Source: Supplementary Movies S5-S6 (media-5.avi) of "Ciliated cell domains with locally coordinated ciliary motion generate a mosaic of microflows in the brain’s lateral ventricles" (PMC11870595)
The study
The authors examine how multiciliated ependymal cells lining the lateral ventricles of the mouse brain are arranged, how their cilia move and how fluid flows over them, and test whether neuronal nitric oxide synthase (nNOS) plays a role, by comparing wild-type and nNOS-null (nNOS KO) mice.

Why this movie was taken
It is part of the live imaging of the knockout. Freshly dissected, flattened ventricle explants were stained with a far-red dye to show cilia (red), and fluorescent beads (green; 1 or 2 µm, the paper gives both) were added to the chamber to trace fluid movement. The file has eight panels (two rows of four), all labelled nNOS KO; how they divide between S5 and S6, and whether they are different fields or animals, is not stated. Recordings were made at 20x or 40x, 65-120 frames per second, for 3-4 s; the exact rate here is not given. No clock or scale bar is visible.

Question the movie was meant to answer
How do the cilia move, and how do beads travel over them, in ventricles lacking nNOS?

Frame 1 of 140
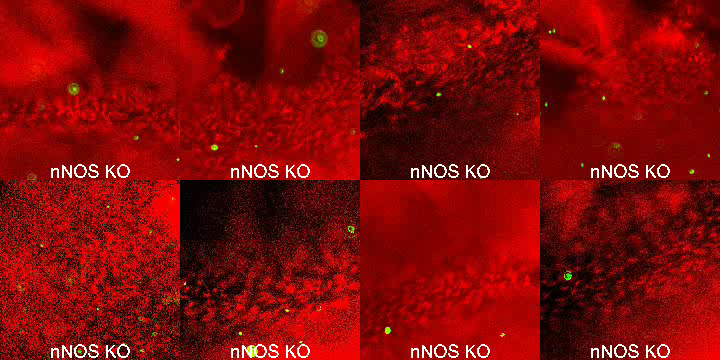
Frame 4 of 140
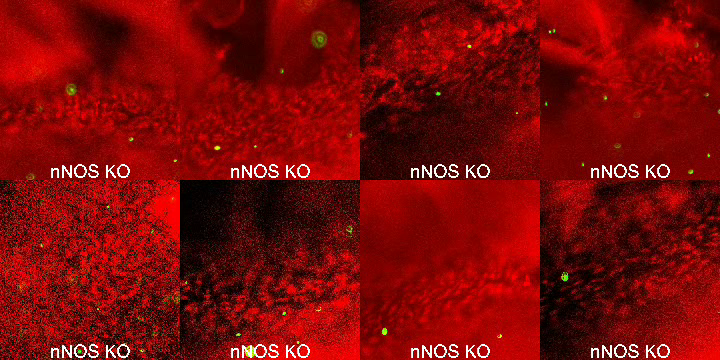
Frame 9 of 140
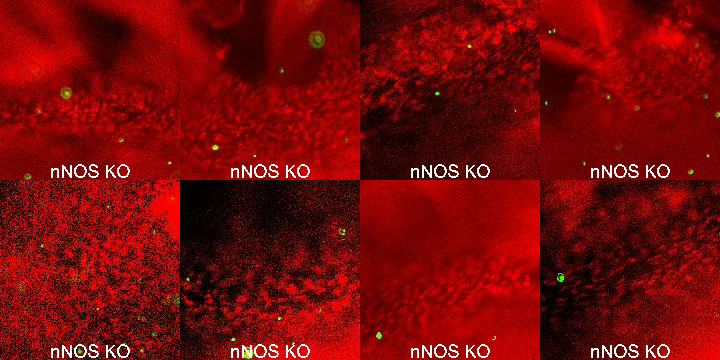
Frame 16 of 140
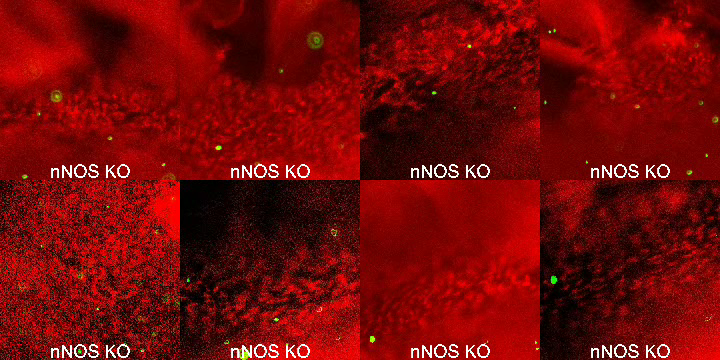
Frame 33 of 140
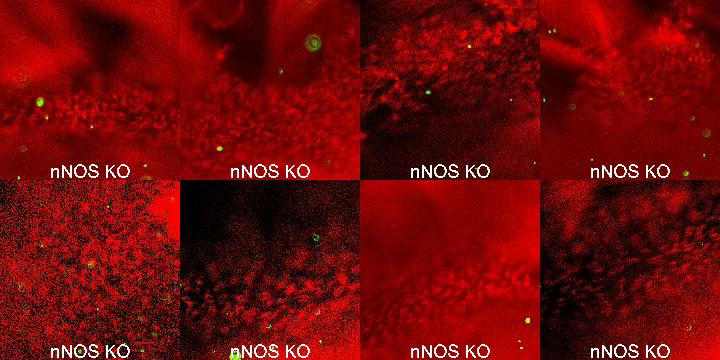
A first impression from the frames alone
One bead traces an almost closed vertical roll over the cilia, reversing heading each time its focus changes. The bead starts blurred and travels with the main stream (frames 1-28). It sharpens and sinks into the band (about 28-44), runs back along the tufts in sharp focus (about 48-80), then stalls, blurs and rejoins the main stream (about 88-140), ending near where it first turned. A single bead changing both focus and heading in this order fits a roll, with near-wall flow one way and overlying flow the other, better than two side-by-side streams. Cilia pushing against the overlying stream, or a return flow in the closed chamber, could produce it. In the ventricle such a roll would trap particles and mix fluid instead of clearing it. The focus and heading changes are visible; the height direction is inferred from blur.

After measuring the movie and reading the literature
One bead circles back over knockout brain cilia
Over one small patch of cilia in a mutant mouse brain explant, a drifting bead sharpened, ran backwards, blurred and drifted forward again through the same spot, which suggests a small tilted or spiralling eddy, although height was not measured and only one bead completed the loop.

First, what failed or could not be run. Height was not calibrated, the beat direction of the cilia beneath was not measured, and no near-focus bead revisits the patch after frame 90, so steadiness is untested. The rule 'near the wall one way, above it the other' does not hold across the field: two other beads in the same band show no rightward motion, although sharp for much of the time.

What is seen: in this explant lacking nNOS, the large bead arrives blurred, drifting left, sharpens at the ciliated band, turns at frame 42, runs right along the tufts in focus, turns at frame 83, then blurs and drifts left, ending 3.7 px from its first turn. The tissue is still and other beads are sharp while this one is blurred, so the focal plane did not move.

The strongest evidence for a height difference is one crossing: 0.2 px apart, the bead moves right when sharp and left when blurred. One steady flat flow cannot do both. A smaller bead also turned and ran right over the patch, so 2 of 2 beads crossing it did so while sharp; its heading agrees with the large bead's sharp leg (cosine 0.98) and opposes its blurred leg (-0.59). Heading follows blur after allowing for in-plane position (partial -0.83), but also follows position after allowing for blur (0.73). The path winds about 350 degrees in one sense. A tilted or spiralling eddy fits better than an upright roll; a current that changed in time remains possible.

The full loop with large focus change is 1 of 161 track segments in 20 panels, repeats included, and 0 of 4 other movies, two of them weak tests. Turning itself is common enough: a wild-type bead makes a U-turn with little focus change, and another knockout bead winds through a small stall-and-turn at constant focus. Nothing can be said about nNOS, and trapping is not shown.

The source paper reports abrupt turns, turnaround paths and colliding microflows; Fig. 4 shows panels 2 and 3 of this file, not this field, and the passages read do not mention height. Ciliary vortices are known in coral, and simulated airway swirls hold particles sideways while lifting them. This is a modest new case of a known kind. Three-dimensional bead tracking with local beat direction would settle it.

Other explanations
1. Mostly planar eddy or shear between neighbouring ciliary domains, spiralling, with incidental height drift: about 22%. For: one-sense winding; right leg at y 116-117, left leg at y 112-114 over x=40-52; partial correlation with y 0.73; constant-focus turns in wild type and knockout. Against: the 0.2 px crossing.
2. Flow changed with time, so the bead met a different current at about f83: about 16%. For: crossing legs are about 86 frames apart and no near-focus bead samples the patch after f90. Against: tracks 7 and 10, 64 frames apart, run similar leftward paths elsewhere; two beads agree at the patch over about f15-76.
3. Closed-chamber return flow or tissue-fold geometry alone: about 5%. Cannot be excluded as contributor (dark gap and fold above the band; chamber depth not given). Against as sole cause: loop about 26 um long and most nearby beads go left.
4. Focal shift, drift, bead swap or sinking: under 2%. Tissue steady, other beads sharp at the same time, one continuous track; gravity cannot account for in-plane reversals.

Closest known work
Nearest: PMC11870595 (source; opened): abrupt planar turns and colliding microflows in the same explants. Left as new: one bead's loop that changes focus and re-crosses its own path in the opposite direction.
Nearest mechanism: PMC12779159 (opened, passages; simulated airway cilia): swirls near cilia tips temporarily trap particles, mix vertically and can confine particles sideways while lifting them. Differs: simulation, not ependyma.
PMC7200650 (opened, passages; coral): stationary ciliary vortices near the tissue by particle tracking; 200-500 um, other animal.
PMC5510810 (opened, passages) and PMC5510807 (opened; little returned): beads in ciliary flow; no measured loop in what was read.
PMC10442439 (opened, passages): 2 um beads near ependymal explants for shear stress; no vortex in what was read.
PMC13388259 (opened, passages; review): uneven near-wall ependymal microflow and mixing.
PMC8008965 (search listing only): same topic, nNOS in mouse trachea.

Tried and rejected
Focal-plane shift and tissue drift: rejected. Bead swap: continuous track; the small bead passes close by and inflates rg at about f54-58. Height as a general switch across the field: rejected. Winding of 350 deg or more as unique to this bead: rejected, the S6 bead also exceeds it, at constant focus. Opposite headings at one place: other hits in main p3, media-3 and media-4, mainly single tracks at near-constant focus with slow or wobbling motion; two (media-4 p2, p8) show some focus difference and were not inspected further. Separating height from y: both contribute. Defocus sign from ring shape: suggestive only. Speeds in um/s not claimed: frame rate and skipping unknown. Knockout-versus-wild-type rate: too few tracks, repeated fields. Beat direction under the loop: not measured.

